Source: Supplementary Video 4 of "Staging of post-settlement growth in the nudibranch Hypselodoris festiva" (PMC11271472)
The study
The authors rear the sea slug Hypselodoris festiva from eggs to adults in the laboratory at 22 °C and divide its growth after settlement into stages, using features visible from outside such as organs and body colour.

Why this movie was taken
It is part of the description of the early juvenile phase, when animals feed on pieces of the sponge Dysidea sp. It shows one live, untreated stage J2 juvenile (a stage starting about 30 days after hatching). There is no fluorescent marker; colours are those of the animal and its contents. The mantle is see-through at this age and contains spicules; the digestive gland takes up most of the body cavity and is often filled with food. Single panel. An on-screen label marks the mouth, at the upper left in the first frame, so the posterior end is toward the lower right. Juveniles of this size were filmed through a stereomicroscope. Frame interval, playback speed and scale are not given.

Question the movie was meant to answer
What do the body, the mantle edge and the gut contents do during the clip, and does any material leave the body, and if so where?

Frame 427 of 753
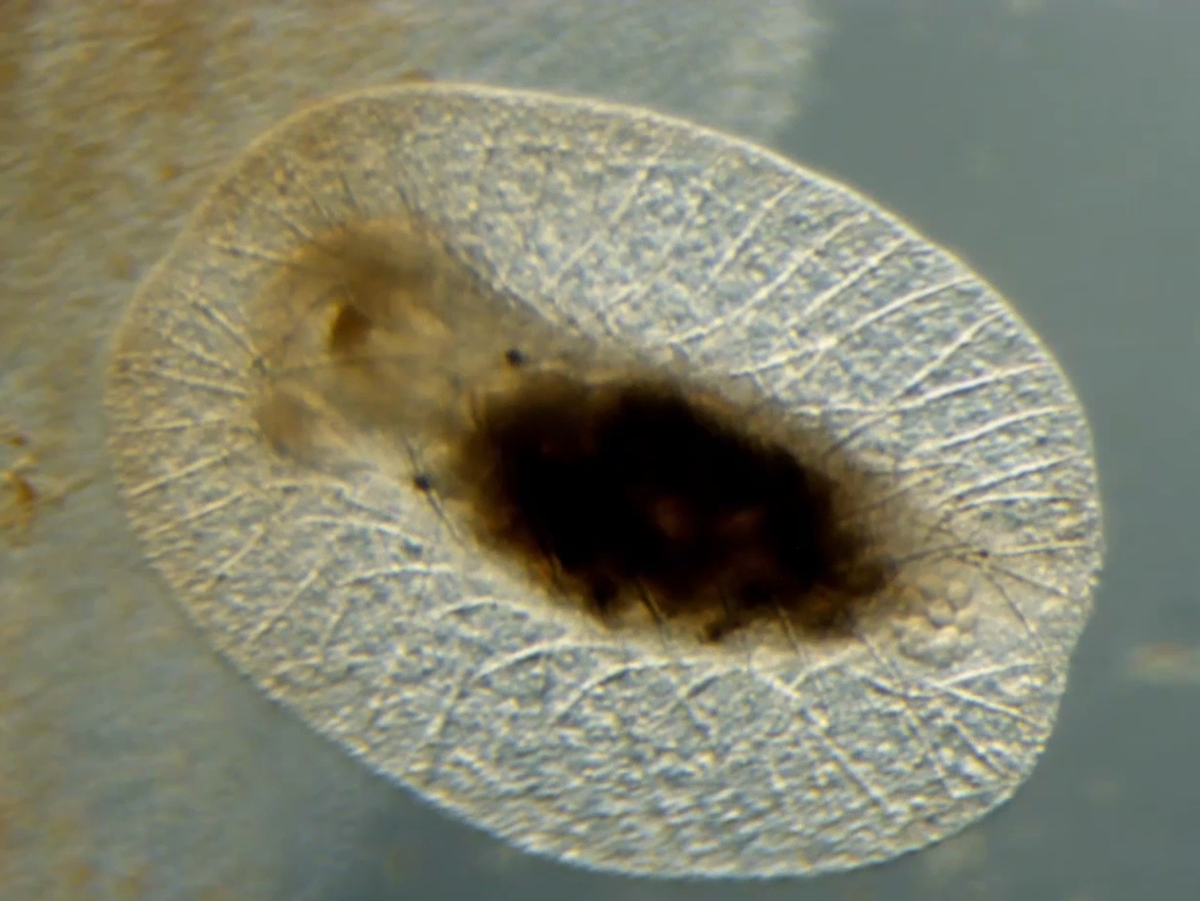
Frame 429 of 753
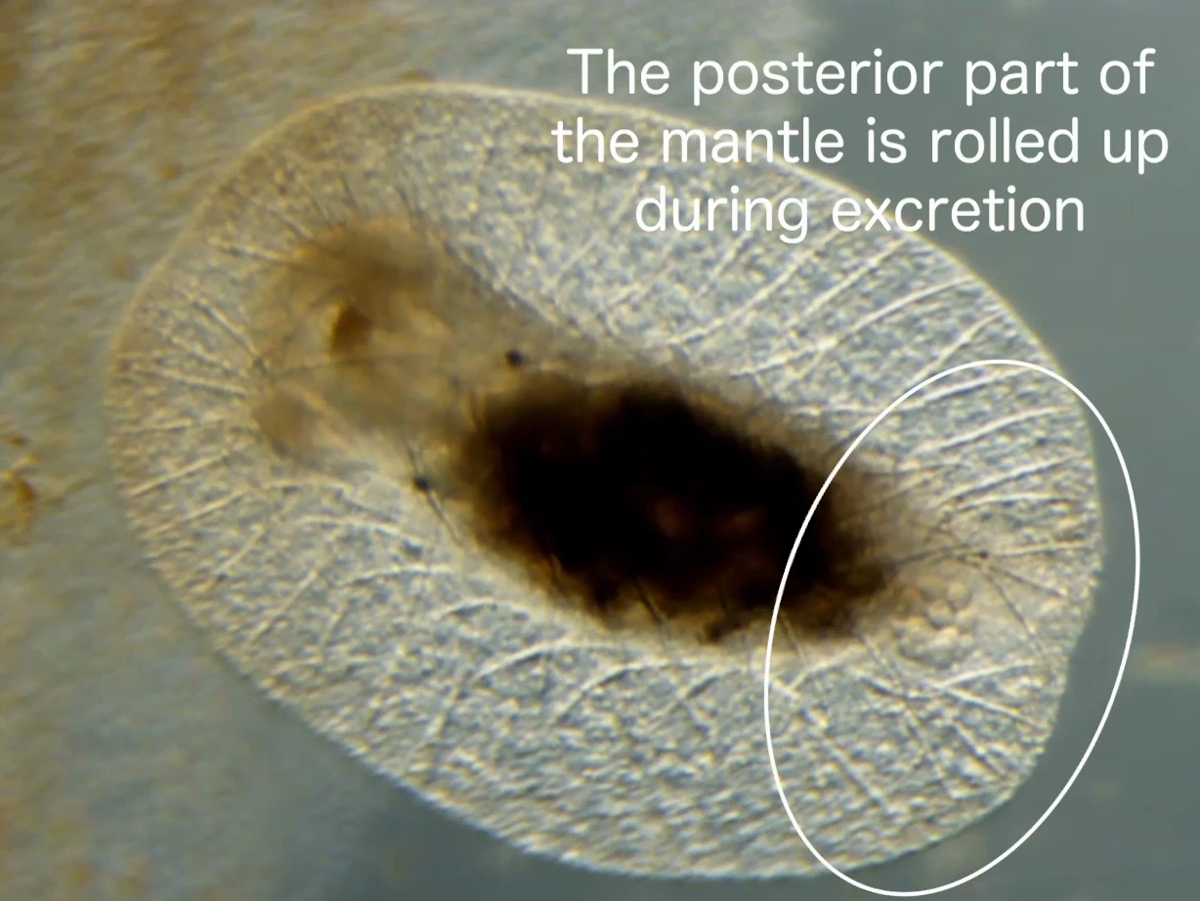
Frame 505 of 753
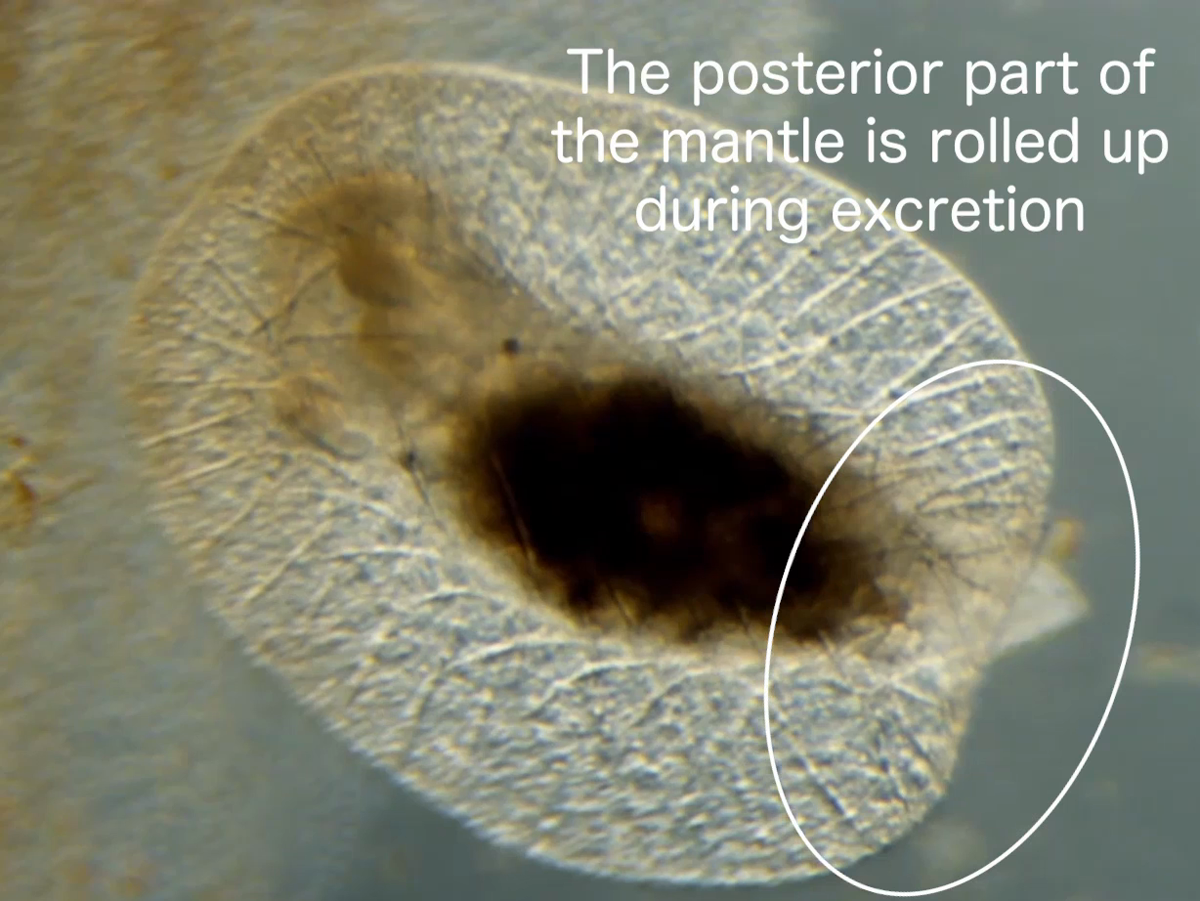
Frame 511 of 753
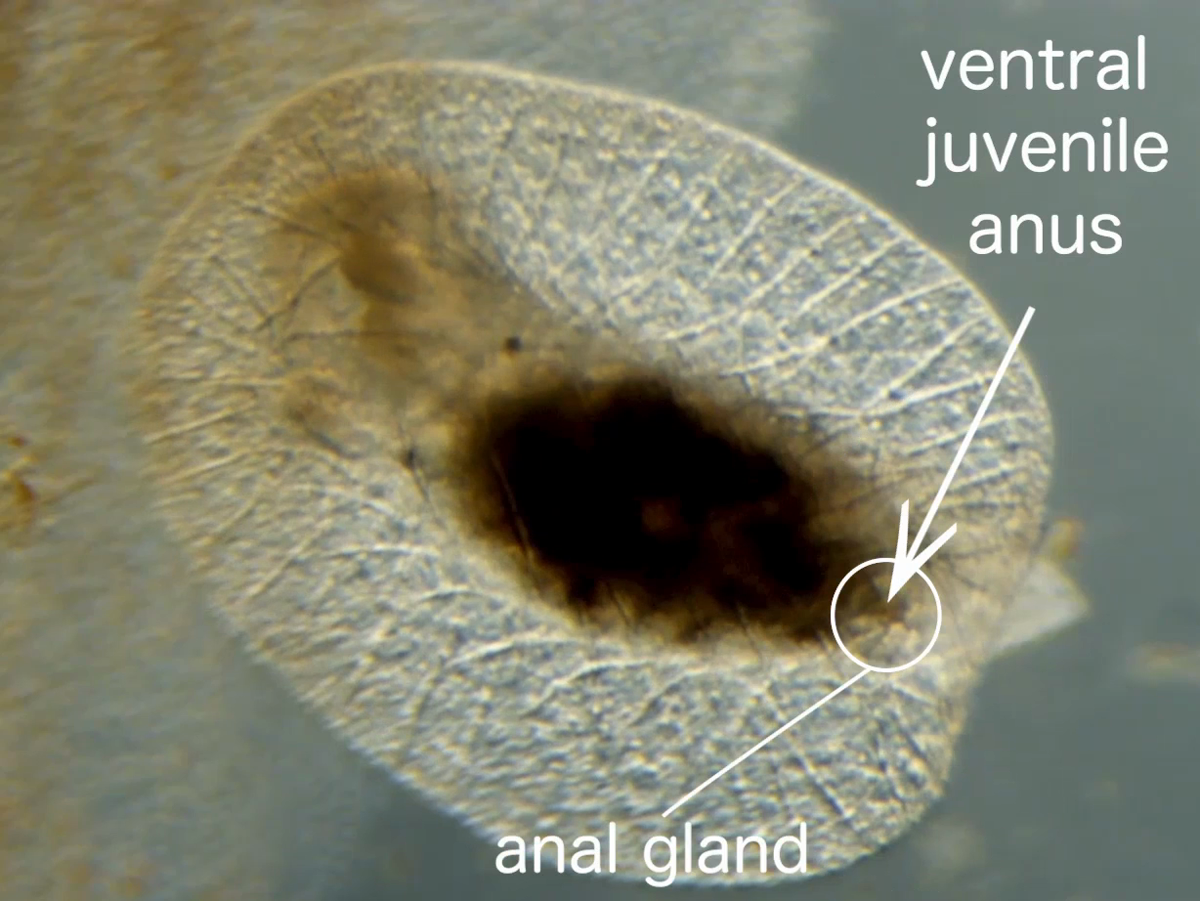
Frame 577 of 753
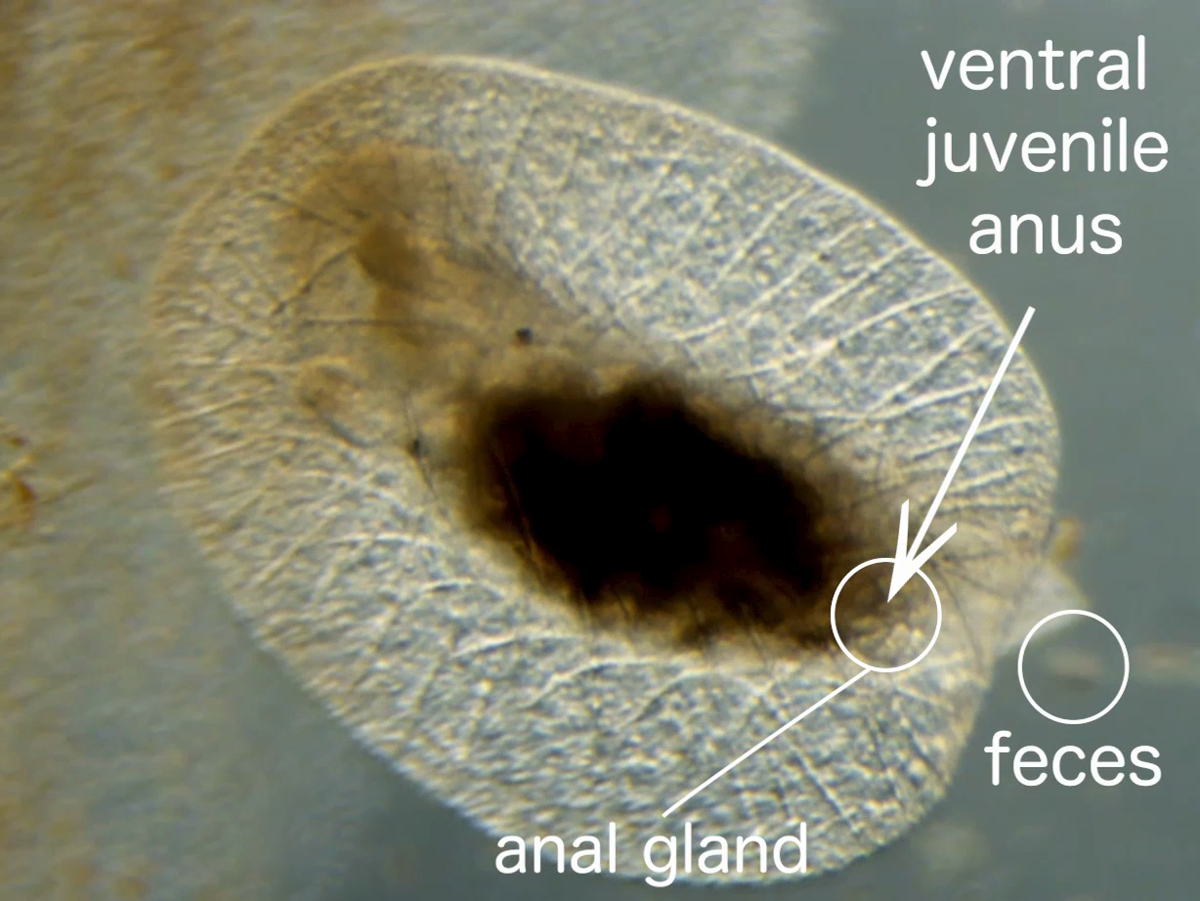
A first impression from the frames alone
The rear mantle folds locally well before faeces appear, as if the animal prepares for defecation. Seen: a shallow indentation forms by about 409-427 and deepens quickly around 480-492. The faecal piece first projects from under the rolled edge at 567, while most of the skirt stays flat. The authors' label links rolling to excretion but not its lead time. Inference: a local mantle motor programme, perhaps triggered by filling of the last gut segment, opens the path from the ventral anus before release. The exact lead is unknown because part of 505-559 appears to be a labelling hold.

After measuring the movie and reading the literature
Baby sea slug lifts mantle before defecating
In the one defecation filmed in one young sea slug, a brown patch appeared at the anal gland, then the rear edge of the mantle folded up, and only afterwards did a pellet leave from beneath it; whether the patch caused the fold was not tested.

A stage J2 Hypselodoris festiva juvenile has its anus on the underside, beneath the mantle skirt. Does the skirt lift before faeces emerge? In the single event filmed (1 of 1, one animal), yes. Nothing here tests why: that needs many timed defecations and rectal stimulation, which this clip cannot supply, and the paper's 'occasionally' implies that excretion also happens without rolling.

The rear margin is almost unindented until about frame 475. Its concavity is 9.2 ± 1.1 px at 409-449, crosses five standard deviations at 477 and reaches about 61 px at 511. The mantle edge slides forward and exposes the foot tail, while the bottom skirt moves only 4-5 px. The pellet first shows at 567. The gap is 90 file frames, about 60 without a frozen labelling hold. No frame rate was found, so no lag in seconds is given. The first reader's onset at 409-427 is not supported: the outline is no more indented than earlier, and the whole skirt had just spread at 351-400. The fold slackens slightly, 60 to 52 px, before the pellet appears, and relaxes after about 631.

The reader's guess about gut filling gets mixed support. A discrete brown patch appears among pale anal gland cells at 441-479; tracked brownness rises from 0.177 to 0.296 between 409 and 471, before the fold, with a flat rear control. The gland centre then darkens and drops in one step at 563-567, as the pellet appears. Against it, the entry patch does not clear at release, the centre does not return to its pre-fold value, and both control regions rise during folding. The patch may therefore not be the expelled piece, and the moving digestive gland may contribute.

Earlier brief contractions of the whole margin (3 of 3) produced neither a comparable fold nor a pellet. In the one J4 excretion filmed, material leaves from the dorsal papilla without an evident fold; stage, animal and view differ, so this is only compatible with a path-clearing role.

The paper already reports rolling during excretion, in text, Fig. 3C and the movie label. What is added is the order and lead in this event. Body-wall action before expulsion is known from C. elegans; eight searches found no nudibranch account. This is a modest refinement of a reported behaviour. Seen: patch, fold, release, relaxation. Untested: trigger, motor programme, necessity.

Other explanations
1) Coincidental skirt adjustment after the whole-body spreading at 351-400. For: the body was already moving; n = 1; the fold slackens a little (60 to 52 px) before release. Against: the bottom skirt is still while the rear retracts, and the fold spans the release, then relaxes. 17%. 
2) Passive lifting by gut or pellet pressure. For: the gland centre darkens as the fold grows. Against: the margin retracts up to 76 px, and remains folded at 625, about 26 live frames after the pellet appears. As sole cause 5%. A common contraction driving both fold and residue is not excluded and would remove the residue-as-trigger reading. 
3) Editing artefact. For: frozen holds at 51-71, 133-149, 179-195, 511-541, 577-609 and a jump at 195-197. Against: the fold at 475-505 is continuous in unheld frames. It affects the lag, not the order. 3% for order. 
4) The brown entry signal is the digestive gland moving under the region, not residue for expulsion. For: the dark gland approaches after 477, the entry signal stays high after release, and the controls rise during folding. Against: a discrete orange patch among pale cells at 441-479, rear control flat to 475. 30% that the pre-fold signal is not the expelled residue.

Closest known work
Nearest: PMC11271472 (opened; source paper): same animal stage, same event, and the link of rolling to excretion. Left as new: only the order and lead within this single event. PMC4657007 (opened): C. elegans defecation programme, posterior body contraction before expulsion; same kind, but a worm, rhythmic, with a known mechanism. PMC9120479 (abstract only): C. elegans enteric motor neurons; more distant. Eight searches found no account of mantle folding before defecation in a nudibranch; they reach open titles and abstracts only, so older mollusc literature is not excluded.

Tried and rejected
Onset at 409-427: rejected, depth within the earlier range. Broad gland brownness and luminance: rejected because the dark digestive gland approaches during the fold; replaced by small tracked regions with controls, which themselves rise a little during folding. Clearing of the entry patch at release: looked for and not found. Loss of the fold at stage J4 as a developmental claim: dropped, since it rests on 1 event in 1 J4 animal. Numerical margin shape in the J4 movie: unusable (26-46 px noise as the animal drifts); the absence of a fold rests on images and kymographs. The pale streak at the right is present from the first frame and is not this pellet. Checks failed for memory and were rerun. Real-time lag: no frame rate or playback speed found.

